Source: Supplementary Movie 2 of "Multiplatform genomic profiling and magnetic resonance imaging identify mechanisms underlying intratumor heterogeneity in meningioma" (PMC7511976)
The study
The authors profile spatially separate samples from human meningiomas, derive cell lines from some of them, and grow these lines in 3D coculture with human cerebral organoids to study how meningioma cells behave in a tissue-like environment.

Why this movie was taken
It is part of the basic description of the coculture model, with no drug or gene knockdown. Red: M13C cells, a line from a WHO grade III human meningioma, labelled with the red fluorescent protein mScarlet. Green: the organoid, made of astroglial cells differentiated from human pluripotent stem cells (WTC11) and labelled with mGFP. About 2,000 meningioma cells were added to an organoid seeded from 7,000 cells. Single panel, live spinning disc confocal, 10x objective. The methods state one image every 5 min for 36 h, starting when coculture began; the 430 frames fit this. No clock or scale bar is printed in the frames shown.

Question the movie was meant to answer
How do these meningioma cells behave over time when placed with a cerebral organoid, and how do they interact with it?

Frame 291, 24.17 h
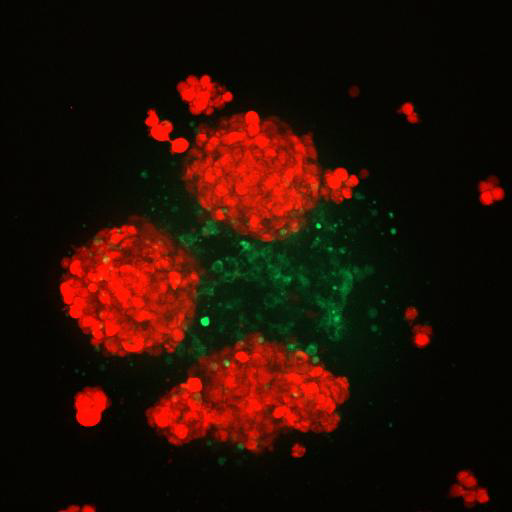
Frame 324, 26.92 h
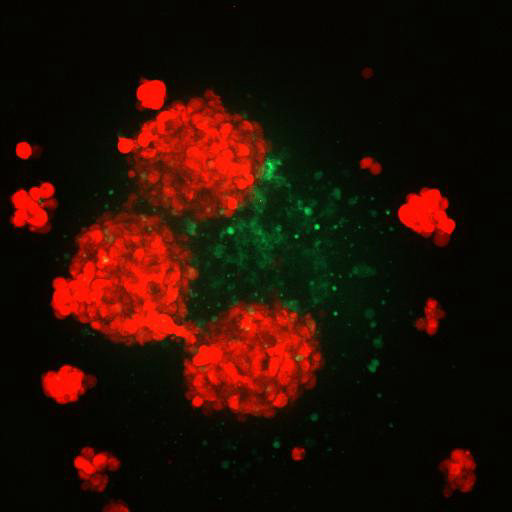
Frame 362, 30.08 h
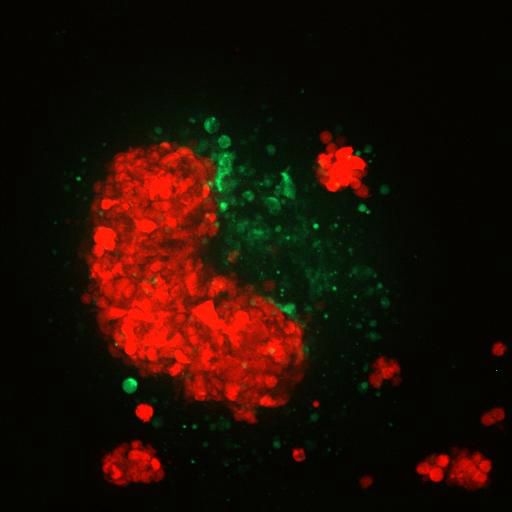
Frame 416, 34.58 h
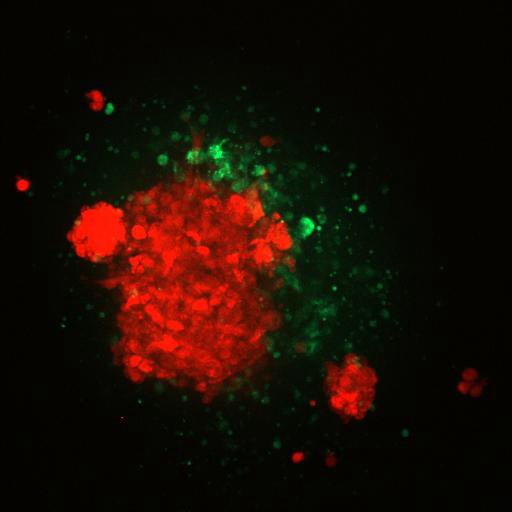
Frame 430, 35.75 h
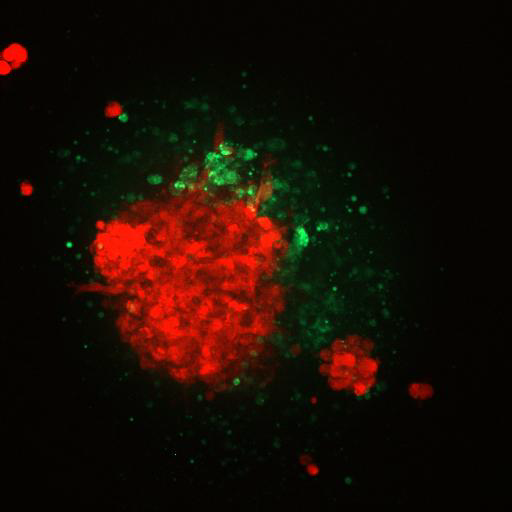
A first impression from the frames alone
Two M13C strands stand out at the remaining bright glial cap. Seen: one faint strand from about 34 h and a second by about 35.6 h radiate from the body among bright mGFP-outlined cells, and one has mGFP at its base. Most of the remaining tumour edge is smooth, apart from the flank process. Inference: surviving glia may offer a track or an attractive signal, making this the movie's best candidate for early infiltration. The strands could instead lie above or below the glia, and the flank process shows that glia are not always needed. The movie ends as this begins.

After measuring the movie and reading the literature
Late tumour strands, not restricted to glia
In the last two hours of one movie, two slender meningioma protrusions appear beside the brightest surviving glial cells, but two of the five clear protrusions seen after 30 h arose where no labelled glia were present, so guidance by glia is not shown.

A grade III meningioma line was placed with an astroglial organoid; over 30 h its cells gathered into three spheres that fused into one body beside fragmenting glia. Do two late strands at the remaining bright glia mark the start of glia-guided invasion? The deciding tests, depth stacks, replicate M13C cultures and spheres without glia, cannot be run on these data, so contact and cause stay untested.

Both strands are there. The first appears as a faint stub at about 34 h and becomes a slender projection reaching up to about 54 px from the body; a thicker part moves outward along it, as expected of an elongating cell. The second is a wedge by 34.75 h, not 35.6 h, with green overlap at its base. They persist across distinct frames and are not bleed-through. Some of the first strand's length comes from the body edge receding about 18 px, although its tip also advances.

The link to glia is weaker. Five clear protrusions were counted after 30 h: these two, one on the right beside dimmer glia, and two at the left flank, where green is at background. The first left one began at the same frame as the right one, detached by about 30.9 h and became a free spindle cell. Labelled glia are thus not needed for a cell to leave this body. Three of five faced glia, as expected when 40% of the edge does (P 0.32). Two of five lay at the bright cap, 11.5% of the edge (P 0.10). That leans towards the reader's idea, but the events are few, chosen after viewing and threshold-dependent. The first strand also starts beside the bright cap and ends beyond it. A red cell of unseen origin beyond the cap at frame 372 could be an earlier escape there.

The grade I movie shows no comparable slender strand in the frames viewed, but an automatic count did not separate the movies (0.29 against 0.23 per 1000 px edge), because round cells touching spheres also score. No grade difference is claimed.

The paper states that M13C spheres invade the organoid; its figure stops at 30 h and the text found does not mention strands. The nearest published case is protrusions from grade 2 meningioma spheroids in Matrigel without astrocytes; glioma invasion along astrocytes is also known. The best reading is single-cell outgrowth at scattered sites, a new example of a known behaviour. Glial guidance is possible, not shown.

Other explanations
(1) Surviving glia attract or guide strands (reader): about 20%. FOR: 2 of 5 events at the bright cap (11.5% of edge; P 0.10), 2 of 4 (P 0.07) if the right-side spindle is left out, about 0.04 for 2 of 3 in the last 22 frames; strand 1 lies alongside the cap's left edge late on; mGFP overlap at strand 2's base. AGAINST: 3 of 5 at the wider glia-facing edge is ordinary (P 0.32); strand 1 starts left of the bright cap (x 193, cap centroid 227) and ends beyond it. These P values rest on few events, chosen after viewing, not independent, and change with threshold.
(2) Tethers left as the body rounds up: about 10%, possibly in part. FOR: edge recedes about 18 px. AGAINST: the tip also advances.
(3) Strands above or below the cap, on the well or unlabelled matrix: cannot be excluded; compatible with the best explanation. Widths give no clear depth separation.
(4) Display or compression artefact: <5%. Red is suppressed, not raised, at bright green blocks, so strands are not bleed-through, though overlap at the base is unreliable.

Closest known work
Nearest, opened in passages: PMC10725030, WHO grade 2 meningioma spheroids in Matrigel show protrusions within 24 h and invadopodia-like projections at 48 h with no astrocyte partner. Same: slender outgrowth from meningioma spheroids in a day or two. Differs: matrix, no glia, other cells. What is left as new is only a live view of such outgrowth beside human astroglia.
PMC7511976 (opened): same movie; reports invasion by spheres, not strands. PMC5602046 (opened, passages): glioma spheroids invade astrocyte scaffolds, aligning along and between astrocytes; same idea as the glial track, different tumour. PMC11887666 (opened, passages): time-lapse of glioblastoma in cerebral organoids with round-to-spindle single-cell invasion and tumour microtubes; different tumour. PMC6342997 (opened, passages): carcinoma cells migrate along fibroblast protrusions. PMC10795458 (opened, passages): meningioma organoids invade collagen/Matrigel, no glia. PMC13126591 (opened, passages): meningioma spheroid invasion assay. Eight searches gave no live record of meningioma strands tracking astrocytes; they cover open-access titles and abstracts only.

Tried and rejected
My first tally of four events was wrong: I had taken the right-side hits of frames 372-374 for docking clusters, but close frames show a spindle from frame 366, before the cluster arrives; the count is now five. A third cap candidate (frames 419-429, about 230,176) looks like haze and compression noise in red and is not counted. Automatic rates over both movies went AGAINST a grade difference: 0.23 in M13C and 0.29 in M10G per 1000 px edge in the last 90 frames; many M10G hits are round cells and small clusters touching spheres on viewing, so the rate is not a test of strands. Width as a depth test was inconclusive. The tip tracker before frame 412, and for strand 2 in frames 404-417 and 426-427, follows haze or a neighbouring cell. Short elongated cells at frames 280-283 were not counted.

